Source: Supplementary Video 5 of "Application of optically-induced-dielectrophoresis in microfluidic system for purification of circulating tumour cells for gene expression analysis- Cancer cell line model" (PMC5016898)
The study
The authors build a T-shaped microfluidic chip in which projected light patterns on a photoconductive layer, under an AC voltage, create local electric field gradients that act on cells (optically induced dielectrophoresis, ODEP). They test it on human prostate cancer cells (PC-3) spiked into blood, and on one oral cancer patient's blood.

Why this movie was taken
The caption gives only the number. From the frames, it probably shows the step in which a rectangular light bar is moved along the side (collection) microchannel; whether the sample is PC-3 or patient cells is unsure. Light-field view, single panel. The yellow-orange band is projected light, not a fluorescent marker. The two dark vertical lines are probably the side-channel walls (design width 400 µm). Stated settings for this step: bar 150 µm wide, 100 µm/s; sucrose solution; 8 V, 100 kHz. No clock or scale bar.

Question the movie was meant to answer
What, if anything, happens to cells in the channel as the light bar moves?

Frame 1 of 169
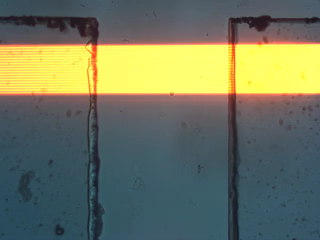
A suspended cell, probably a single one, is resting at the light bar's edge on the side-channel side, near the mouth where the collection channel meets the main channel. It is a small round body in mid-channel, about 13 µm across if the walls are 400 µm apart. That would suit a PC-3 cell or a large leukocyte, but nothing here labels its identity.

Such a cell is a conductive cytoplasm wrapped in a thin insulating membrane. In low-conductivity sucrose, a 100 kHz field can partly cross the membrane and polarise the interior, and intact cells are generally drawn toward stronger field (positive dielectrophoresis). Light lowers the photoconductor's resistance, so field enters the liquid above the bar and its gradient is steepest at the edges. The pull scales roughly with the cube of cell radius and drag only with radius, so larger cells are usually carried faster than small blood cells.

The test is whether this pull beats drag and adhesion as the bar moves. The cell's place at the edge fits electrical capture, but one frame cannot separate that from chance or sticking. The bar spans about 150 µm, as stated. Specks beyond the walls lie outside the channel and are probably debris; the faint marks inside it remain unidentified.

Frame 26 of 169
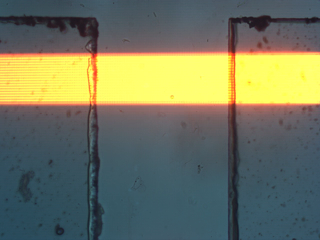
The cell is first drawn into the light, then carried with it, so it is free and responding to the field. While the bar still stands still, the cell moves several micrometres inward from the edge (between frames 5 and 9) and stops there. This fits positive dielectrophoresis pulling a polarised, probably membrane-intact cell toward stronger field; the AC voltage may have come on just then, though nothing shows this.

By frame 22 the bar is advancing deeper into the side channel, and the cell reverses to follow. It covers roughly 15–20 µm while the bar's leading edge covers nearly 30, so the cell now sits farther behind that edge. Drag or brief surface friction probably causes this lag. Other marks in the channel stay put and are probably stuck.

Bulk flow explains this less well, because the cell's reversal coincides with the bar's motion. Its edge position in frame 1 was therefore neither firm sticking nor its settled capture position.

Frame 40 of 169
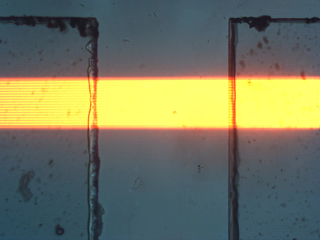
The cell is still being transported by the moving light, but it is losing ground, so the pull on it is not fully matching resistance. It travels about 45 µm down the side channel while the bar advances about 70, and its distance behind the leading edge roughly doubles, from about 20 to about 45 µm.

The cell keeps close pace at first, covering 27 µm of a 35 µm advance. The lag opens mostly at the end, when it covers only about a third of an 18 µm advance. The worst slip thus comes with a modest advance rather than the largest one, so drag rising with speed is probably not the whole cause; the view refreshes only about every fifth frame, so speeds within an advance are unknown. What has changed is the cell's place: it now lies tens of micrometres from the leading edge, where the field gradient, and so the dielectrophoretic pull, is probably weaker.

The cell also drifts some 7 µm sideways. The bar is tilted by less than 1°, too little to cause this, so weak flow (perhaps electroosmotic) or an uneven field may contribute. A mark on the channel floor stays put as the light reaches it, consistent with adhesion.

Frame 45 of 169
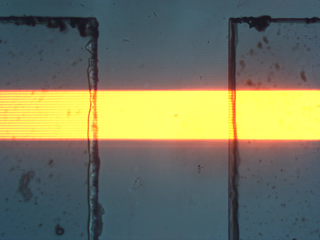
The cell is slipping backward within the moving light but has not escaped it. It advances only about 10 µm down the side channel while the leading edge moves about 35 µm, so its lag grows from nearly 50 to just over 70 µm and it now lies near the bar's midline.

This probably reflects where the dielectrophoretic force acts. Well inside a wide, evenly lit bar the field should be nearly uniform, so even a strongly polarised cell feels little net pull and drag dominates. The lag is therefore better read as slip across a weak-gradient interior than as failing capture. If so, the approaching trailing edge should push the cell forward again; that is not yet seen.

The cell also shifts about 4 µm sideways, so weak flow or uneven field may still contribute, and it is not firmly stuck. By contrast, a small mark in the channel is left behind unmoved as the trailing edge passes, so it is probably adherent or unresponsive debris.

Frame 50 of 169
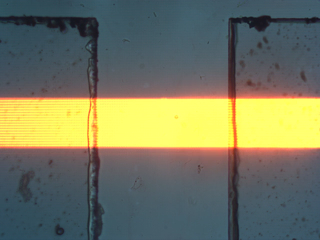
The cell has nearly stopped responding to the light's advance, which is what a polarised cell should do where the field is strong but almost uniform. It creeps only about 4 µm down the side channel while the bar moves roughly 23 µm, a smaller share of the bar's travel than in the last interval. It has therefore slipped past the midline into the trailing half, about 90 µm behind the leading edge and a little under 60 µm ahead of the trailing one.

Dielectrophoretic force depends on the field gradient, so near the middle it probably falls too low to overcome drag or light contact with the floor. Brief adhesion would look much the same, and this interval cannot exclude it. The sideways drift has almost ceased, which weakens the case for a steady cross-flow. The deciding test is still ahead: a free, responsive cell should speed up as the trailing edge nears, whereas a stuck one would be left behind.

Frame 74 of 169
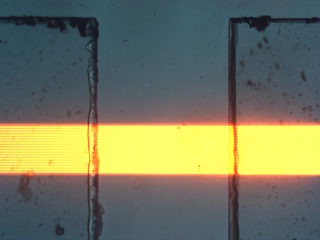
The deciding test comes out for a free, electrically responsive cell: the trailing edge recaptures it and carries it down the side channel. At first the cell stays put while the bar advances about 16 µm. Then, between frames 58 and 62, it moves roughly 10 µm backward to meet the approaching edge, and from there it keeps pace, with cell and bar both covering about 40 µm. It rides roughly 10 µm inside that edge, with little slip.

The backward step corrects my forecast that the trailing edge would simply push the cell forward. In related chips, cells under positive dielectrophoresis are drawn to the edge of a light image (PMC7438881). A field maximum just inside the lit edge probably attracts this polarised cell from the interior in the same way, then holds it against drag. The earlier stall therefore fits a weak-gradient interior better than firm adhesion, though brief sticking remains possible.

A sideways shift of about 8 µm, spread over the backward step and the ride that follows, suggests local flow or field unevenness. A dark mark in the channel stays fixed as the light reaches it, so general bulk flow is not needed.

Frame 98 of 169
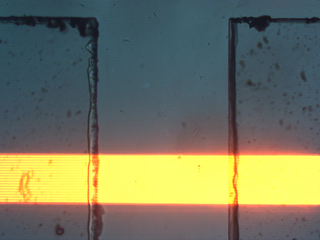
The trailing edge now holds the cell as a stable moving trap: cell and light both advance about 85 µm down the side channel, and the cell stays 6–10 µm inside that edge. It matches the light in every successive view, whether the bar has advanced about 9 µm or about 23 µm, so here the pull matches drag, and the sideways drift is down to a micrometre or two.

The contrast with the leading edge is informative. A cell lagging there slips into the weak-gradient interior and loses its grip, whereas one lagging at the trailing edge moves toward the steep field boundary, which probably pulls it back into the light. Such self-correction would explain transport without progressive slip. Speed alone does not account for the difference: bar advances of 16–18 µm between views carry the cell fully here, whereas similar advances carried it a third of the way or not at all when it lay deep in the light.

Several marks stay fixed as the light crosses them, including a faint round one about the cell's size that emerges behind the bar. General flow therefore need not carry the cell; those marks are probably adherent or unresponsive. The cell's identity remains untested.

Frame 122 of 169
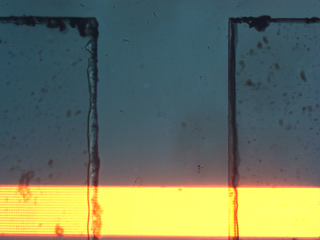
The cell stays locked in its moving trap, so the inward pull at the trailing edge still balances the resistance to its motion. Cell and light both advance about 91 µm down the side channel, and the cell remains 5–9 µm inside the edge with almost no sideways drift. The bar's pace is fairly even, about 17–21 µm between successive views, and the cell covers nearly the same distance each time. Its slip does not accumulate, which supports the self-correcting trap proposed earlier.

The steady grip suggests that the cell's polarisability has not fallen much. A leaking membrane would let ions escape into the sucrose and would probably weaken positive dielectrophoresis, so the membrane is probably still intact. This is no viability test: in a related chip, 10 Vpp at 100 kHz lysed cancer cells (PMC7345979), so damage at this low frequency is a real possibility.

Two small dark marks stay in place as the same edge sweeps past them. They are probably adherent, or too small or weakly polarised to be pulled, and their immobility again argues that flow need not carry the cell.

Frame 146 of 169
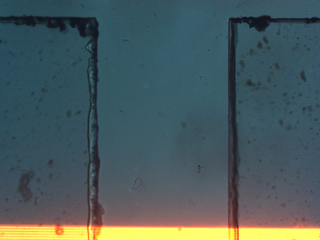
The trap keeps its hold as the light carries the cell toward the limit of view: cell and trailing edge both advance about 115 µm with no clear sideways drift. The advances are fairly even at first, about 17–23 µm between successive views, and the last one is about 39 µm. The cell matches them all and still sits 5–9 µm inside the edge after the longest. A faster bar or a missed view could explain that longer advance, since each view is simply repeated for several frames; the same repetition means that a true pause of the light cannot be recognised here.

If the last advance was really faster, stronger drag should have drawn the cell closer to the boundary, so the near-constant offset would suggest a steep restoring gradient with force to spare. If not, it shows only that the cell was not lost over a long advance. The cell also shows no obvious swelling or collapse.

A faint irregular mark in the channel is left unmoved behind the light, probably adherent or unresponsive. With the leading edge now out of view, only the trailing-edge hold can be judged.

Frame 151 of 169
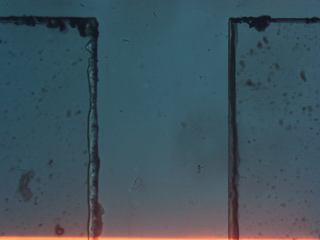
The cell has most likely been carried out of view still held by its moving trap. The trailing edge advances roughly 30 µm farther down the side channel and now lies within about 10 µm of the limit of view. A cell riding its usual 7–10 µm inside that edge would be at or just past that limit, and no round body is left in the channel behind the light. Had the cell stuck or lost its polarisability, it should have been left behind there. Its disappearance is therefore better read as continued transport than as lysis or release, although its grip can no longer be observed directly.

The cell-sized round mark, the irregular outline and the dark cluster in the channel all keep their positions after the light has passed. They are probably adherent cells, remnants or debris, and their stillness again argues against flow having swept the cell away. Delivery to the collection end, and the cell's identity, remain unshown.

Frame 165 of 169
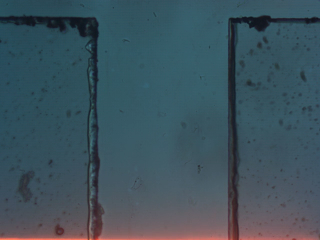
The cell stays out of view, and nothing new happens in the visible part of the collection channel. The light has almost stopped, its trailing edge moving only a few micrometres to the limit of view, so a cell held at its usual 7–10 µm inside that edge would rest just beyond sight. No round body is left behind or drifts back, which argues against an appreciable return flow carrying a released cell toward the main channel. It cannot show that the cell is still held, since a freed cell in still liquid could also stay hidden.

The cell-sized round mark, irregular outline and dark cluster remain fixed, consistent with adhesion. Overall, the movie supports light-guided transport of one unlabelled cell, with slip inside the bar and a firm hold at its trailing edge. It does not show final collection, viability or separation from blood cells.

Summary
A cell in low-conductivity sucrose is a conductive cytoplasm inside an insulating membrane, and an AC field polarises it. Light switches the field on locally, and an intact cell is usually drawn toward stronger field (positive dielectrophoresis) against viscous drag. Here one unlabelled round cell, about 13 µm across if the walls are 400 µm apart, starts at the bar's edge (frame 1), moves about 10 µm into the light (frames 5–9) and follows the advancing bar (by frame 22). It then slips backward through the lit interior (frames 26–50), probably because the gradient there is weak. Near the trailing edge it steps about 10 µm toward that edge (frames 58–62) and is then held roughly 5–10 µm inside it. It matches the light in every view until frame 146, after about 400 µm of total travel. By frame 151 it is out of view, most likely still carried, and it does not return by frame 165. Timing is by frame number only; each view is repeated for about five frames, so pauses and speeds within that span cannot be read.

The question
The moving light bar carries a cell along the collection channel; for this one cell the answer is clear. Frames 1, 45 and 74 show it entering the light, slipping and being caught at the trailing edge. Frames 74–146 show locked transport. Fixed marks in the channel make general flow an unlikely cause. Supplementary Video 2 repeats the behaviour with another cell, which slips from near the leading edge and is then held near the trailing one. In Supplementary Video 4 a ring of light passes over a cell that stays still, and only later is that cell drawn about 30 µm into the light. Light alone therefore does not move it; the voltage probably came on then, though nothing shows it. That cell carries a fluorescent marker and a nuclear signal, and it leaves for the side channel close to where this cell begins, so it is probably the same cell. Dielectrophoresis is still inferred rather than isolated, and this movie does not show arrival at the collection end, viability, or separation from blood cells.

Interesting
First, the cell slips at the leading edge and in the interior but locks at the trailing edge, and a second cell in Supplementary Video 2 does the same. The trailing edge may be a self-correcting trap whose strength reports the cell's size and polarisability. Advances of 16–18 µm between views carry the cell fully at the trailing edge but poorly or not at all deep inside the light, so position probably matters more than speed. The behaviour is clear, the mechanism probable. Sweeping bars of different widths and speeds past cells of known size, with a field model, would test it.

Second, a faint round mark about the cell's size stays fixed as the light crosses it. It could be an adherent cell, a dead cell with a leaky membrane, or debris on a chip surface. I am unsure. Viability and nuclear dyes, refocusing through depth and raising the voltage would separate these.

Third, the cell drifts about 20 µm sideways up to frame 74, then hardly at all once locked. The cell in Supplementary Video 2 drifts about 40 µm the same way, much of it while locked, so loose holding is not the whole cause. The bar's tilt is under 1°, too little to explain it. Weak electroosmotic or thermal flow, or an uneven field, remain guesses. Tracer beads with the voltage and light switched separately would test it.

